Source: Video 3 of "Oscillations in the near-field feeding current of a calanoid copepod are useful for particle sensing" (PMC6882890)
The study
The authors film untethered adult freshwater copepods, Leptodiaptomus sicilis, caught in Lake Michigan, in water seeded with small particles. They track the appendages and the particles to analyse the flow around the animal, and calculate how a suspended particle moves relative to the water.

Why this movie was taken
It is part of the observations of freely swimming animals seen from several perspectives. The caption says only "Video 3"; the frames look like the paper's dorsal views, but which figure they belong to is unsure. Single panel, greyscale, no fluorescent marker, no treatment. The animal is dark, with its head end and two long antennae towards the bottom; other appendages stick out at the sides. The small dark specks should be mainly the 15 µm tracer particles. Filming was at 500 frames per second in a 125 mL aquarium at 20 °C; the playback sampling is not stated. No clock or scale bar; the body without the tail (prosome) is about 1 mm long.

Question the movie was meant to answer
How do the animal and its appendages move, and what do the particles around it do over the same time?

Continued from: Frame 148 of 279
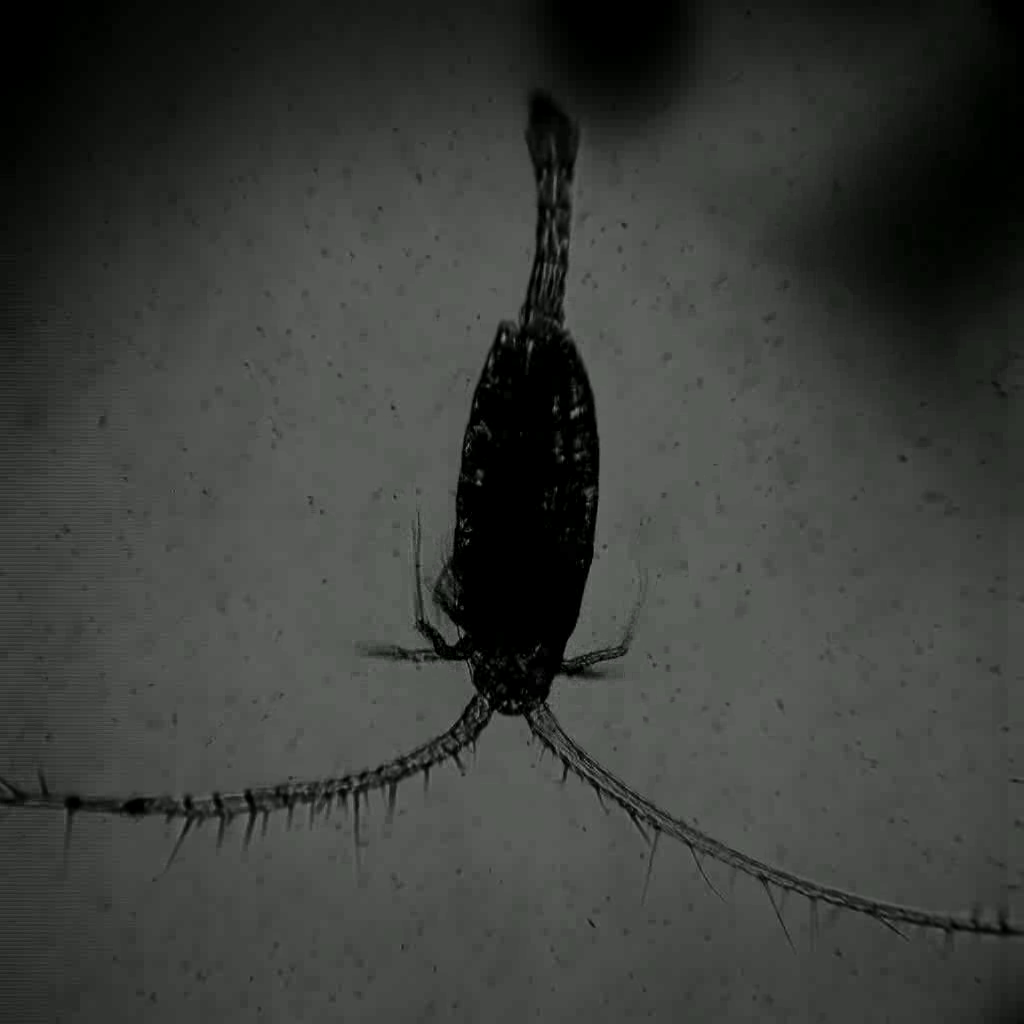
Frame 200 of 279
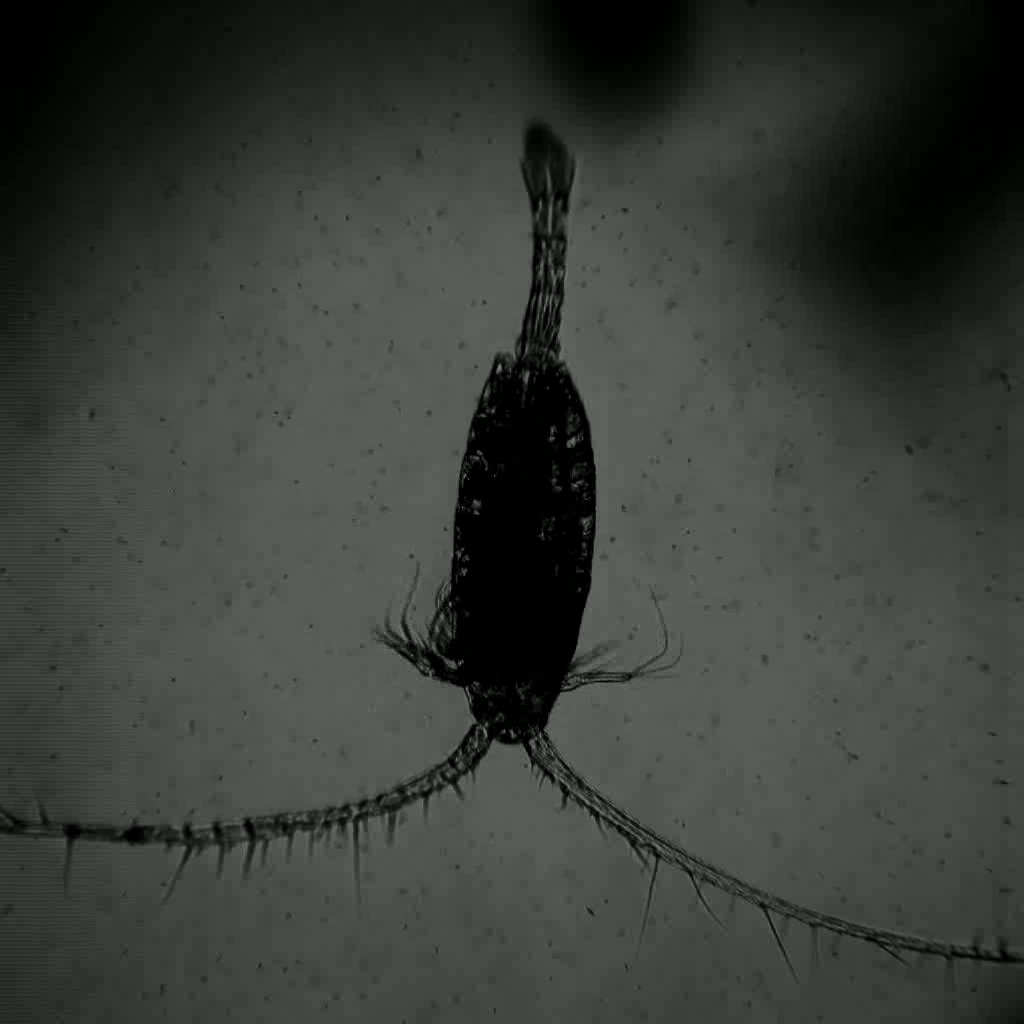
The copepod is still cruising at its earlier pace, so beating now appears steadily sustained rather than a short burst. It advances another 7% or so of a prosome length in just over four beats, about 18 µm per beat, with only a slight sideways drift. The antennules keep their spread posture, with no sign of an escape.

Within each 12-frame beat, the longer branch's tailward sweep and headward recovery take roughly equal time. Net pumping therefore probably comes less from a fast stroke and slow return than from shape: the setae follow their shaft with a lag of two to three frames, so they are still curved tailward early in the sweep, come into line late in it, and bend sharply tailward in recovery. Shaft and setae thus never retrace the same path, and in viscous flow such a changing shape matters more than speed. The flank comb spreads widest late in that sweep and flattens during recovery, so its timing remains coupled.

The current has a clear shape. Tracers level with the antennules move inward by about 4–5% of a prosome length, those along the flanks stream tailward and outward, and most ahead of the head creep toward it. Opposite directions in different places argue against background drift.

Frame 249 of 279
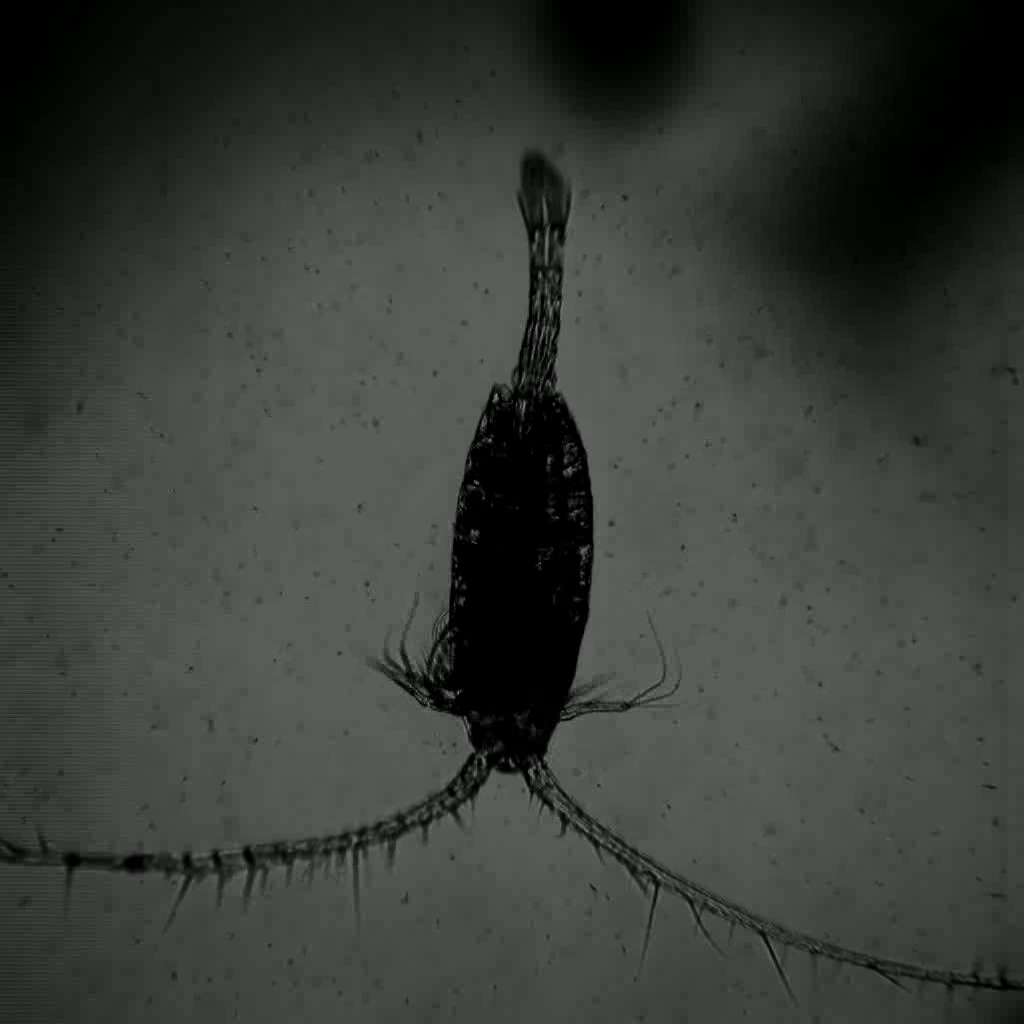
The copepod is still cruising without visible adjustment: it gains about 7% of a prosome length headward in four beats, roughly 18 µm each, with antennules spread and body axis almost unchanged. Both limb pairs return to almost exactly their frame-200 posture after 49 frames, refining the period to about 12.25 frames (near 41 beats per second if none were skipped). Such regularity suggests a central rhythm driving both sides, with limb shape and seta bending still repeating each beat.

Tracers well out from both flanks shift tailward by about 7% of a prosome length and outward by 3–5%, while those level with the antennules move inward by about 4–5%; uniform drift could not do both. Ahead of the head most specks close in only slightly, one by about 7%, and others hold still, perhaps because they lie at different depths. The limbs are therefore drawing water in from ahead and from the sides and sending it tailward, spreading as it goes. That pattern would bring food within reach, but no capture is visible.

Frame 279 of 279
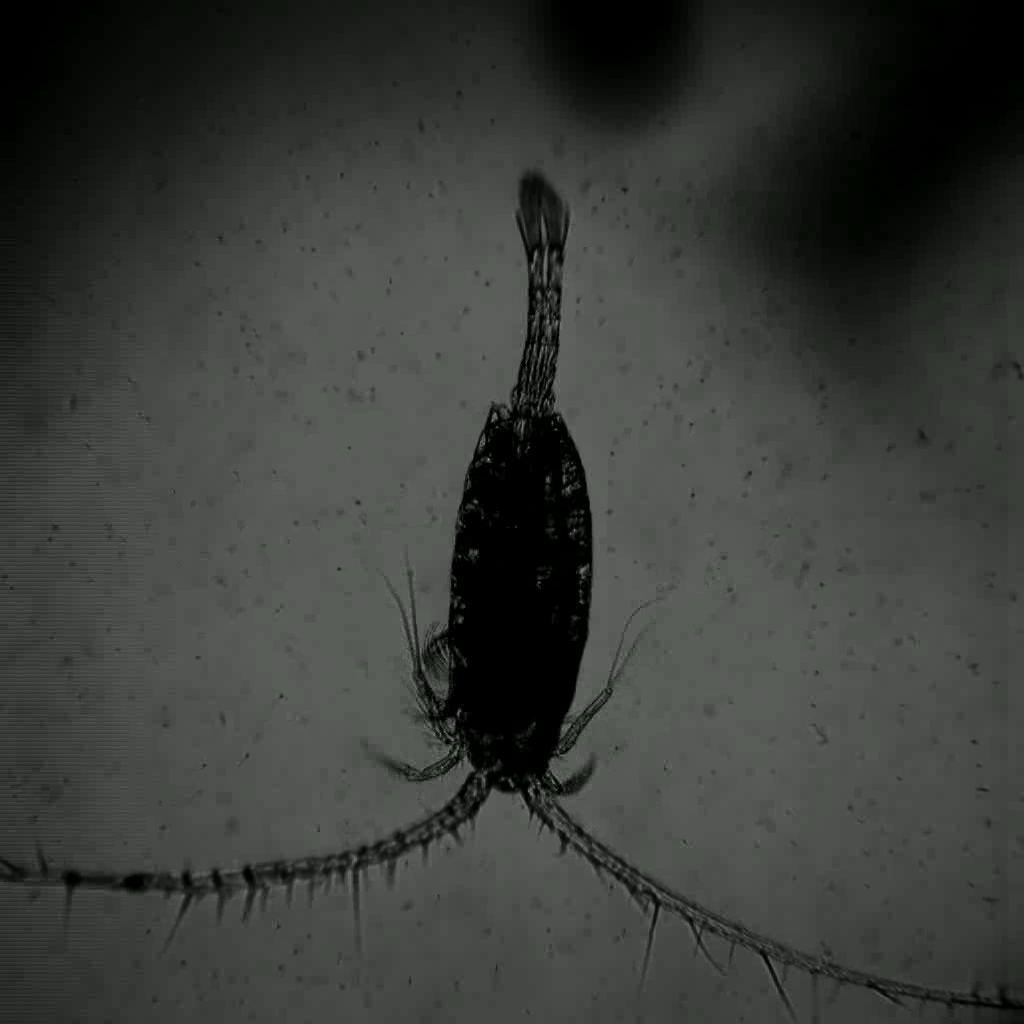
The copepod is still cruising on the same beat to the end of the movie, with no visible capture or escape. It advances headward by about 5% of a prosome length in nearly two and a half beats. This is slightly more per beat than before because the two moments fall at opposite beat phases: the earlier one comes early in the body's forward surge and the later one after it.

The longer branch has gone from the start of its sweep, setae still bent sharply tailward, to a diagonal tailward reach with setae nearly in line with its shaft, its sweep just over. Its partner, which lay swept toward the flank, has returned curled beside the head, and the flank comb is widely spread. Sweep and recovery each take about six frames, so seta bending still looks more important than unequal speed.

Distant specks barely move, while those along one flank stream tailward by about 14% of a prosome length (near 2.4 mm/s) and those ahead of the head close in by about 2%. Continuous limb action thus explains both the sustained swimming and the feeding current, but particle slip remains unmeasured here.

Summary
The copepod swims slowly and continuously by beating its feeding appendages (probably second antennae and mandibular palps), which also drive a feeding current. On each side the two main branches stroke in opposite phases (frames 4–13), while the two sides stay in step. The long setae lag their shaft by two to three frames: they line up late in the tailward sweep, then bend sharply tailward in recovery. This shape change probably gives net thrust at a Reynolds number near 1, where a stroke that simply reversed would achieve little.

The posture repeats about every 12.25 frames, or 41 beats per second if no camera frames were skipped. Over 279 frames (about 0.56 s on that assumption) the animal makes nearly 23 beats and advances just over 40% of a prosome length, roughly 0.4 mm. That averages 0.7 mm/s, or 18 µm per beat, but within each beat speed swings between about 0.35 and 1.35 mm/s. The antennules stay spread, and no escape or capture is visible.

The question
The movie answers the question largely. It is clear about the animal: frames 1–13 resolve a full beat with opposed branches, and frames 59–279 show the rhythm sustained during slow headward travel.

It also shows the current, from the first beat onward. Many tracers can be followed. Those beside the trunk stream tailward, typically at 1–2 mm/s and up to about 2.5 mm/s, spreading outward. Those level with the antennules move inward from both sides, and most ahead of the head creep toward it; one near the midline does so from about frame 166 and speeds up late. Distant tracers barely move. Relative to the animal, particle paths converge toward the limbs and pass back along the flanks. At one body width the tailward flow pulses without reversing on average, so alternating strokes probably smooth it, while right at the limb tips a particle can slip briefly headward between tailward jumps. Depth is unknown, and particle slip cannot be judged because water velocity is not measured separately.

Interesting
The body surges once per beat, fastest midway through the longer branch's tailward sweep, while nearby water tends to stream tailward fastest later, as that branch returns and its partner sweeps. I am confident of the surge, less so of the water's phase. The longer branch may supply most of the thrust, with the partner helping to keep the current going. Flow measured at several depths together with limb angles would test this.

The flank comb, perhaps a maxillule, maxilla or maxilliped, spreads widest late in the longer branch's sweep and flattens during recovery. It could be actively coordinated to handle incoming water, or passively bent by flow. I am fairly sure of the timing, not of the limb or the cause. Ventral and lateral filming, with muscle recordings in tethered animals, could separate these.

The urosome and tail fan come into focus through the movie while one antennule base softens, and the antennule bases come to flank the tip of the head instead of lying below it. The animal is therefore probably pitching or rolling slowly as it cruises, with an in-plane turn of only about 2°. Confidence is moderate, because depth change and uneven illumination also affect sharpness. Two synchronised orthogonal cameras would measure orientation and show whether steering involves left–right stroke differences.

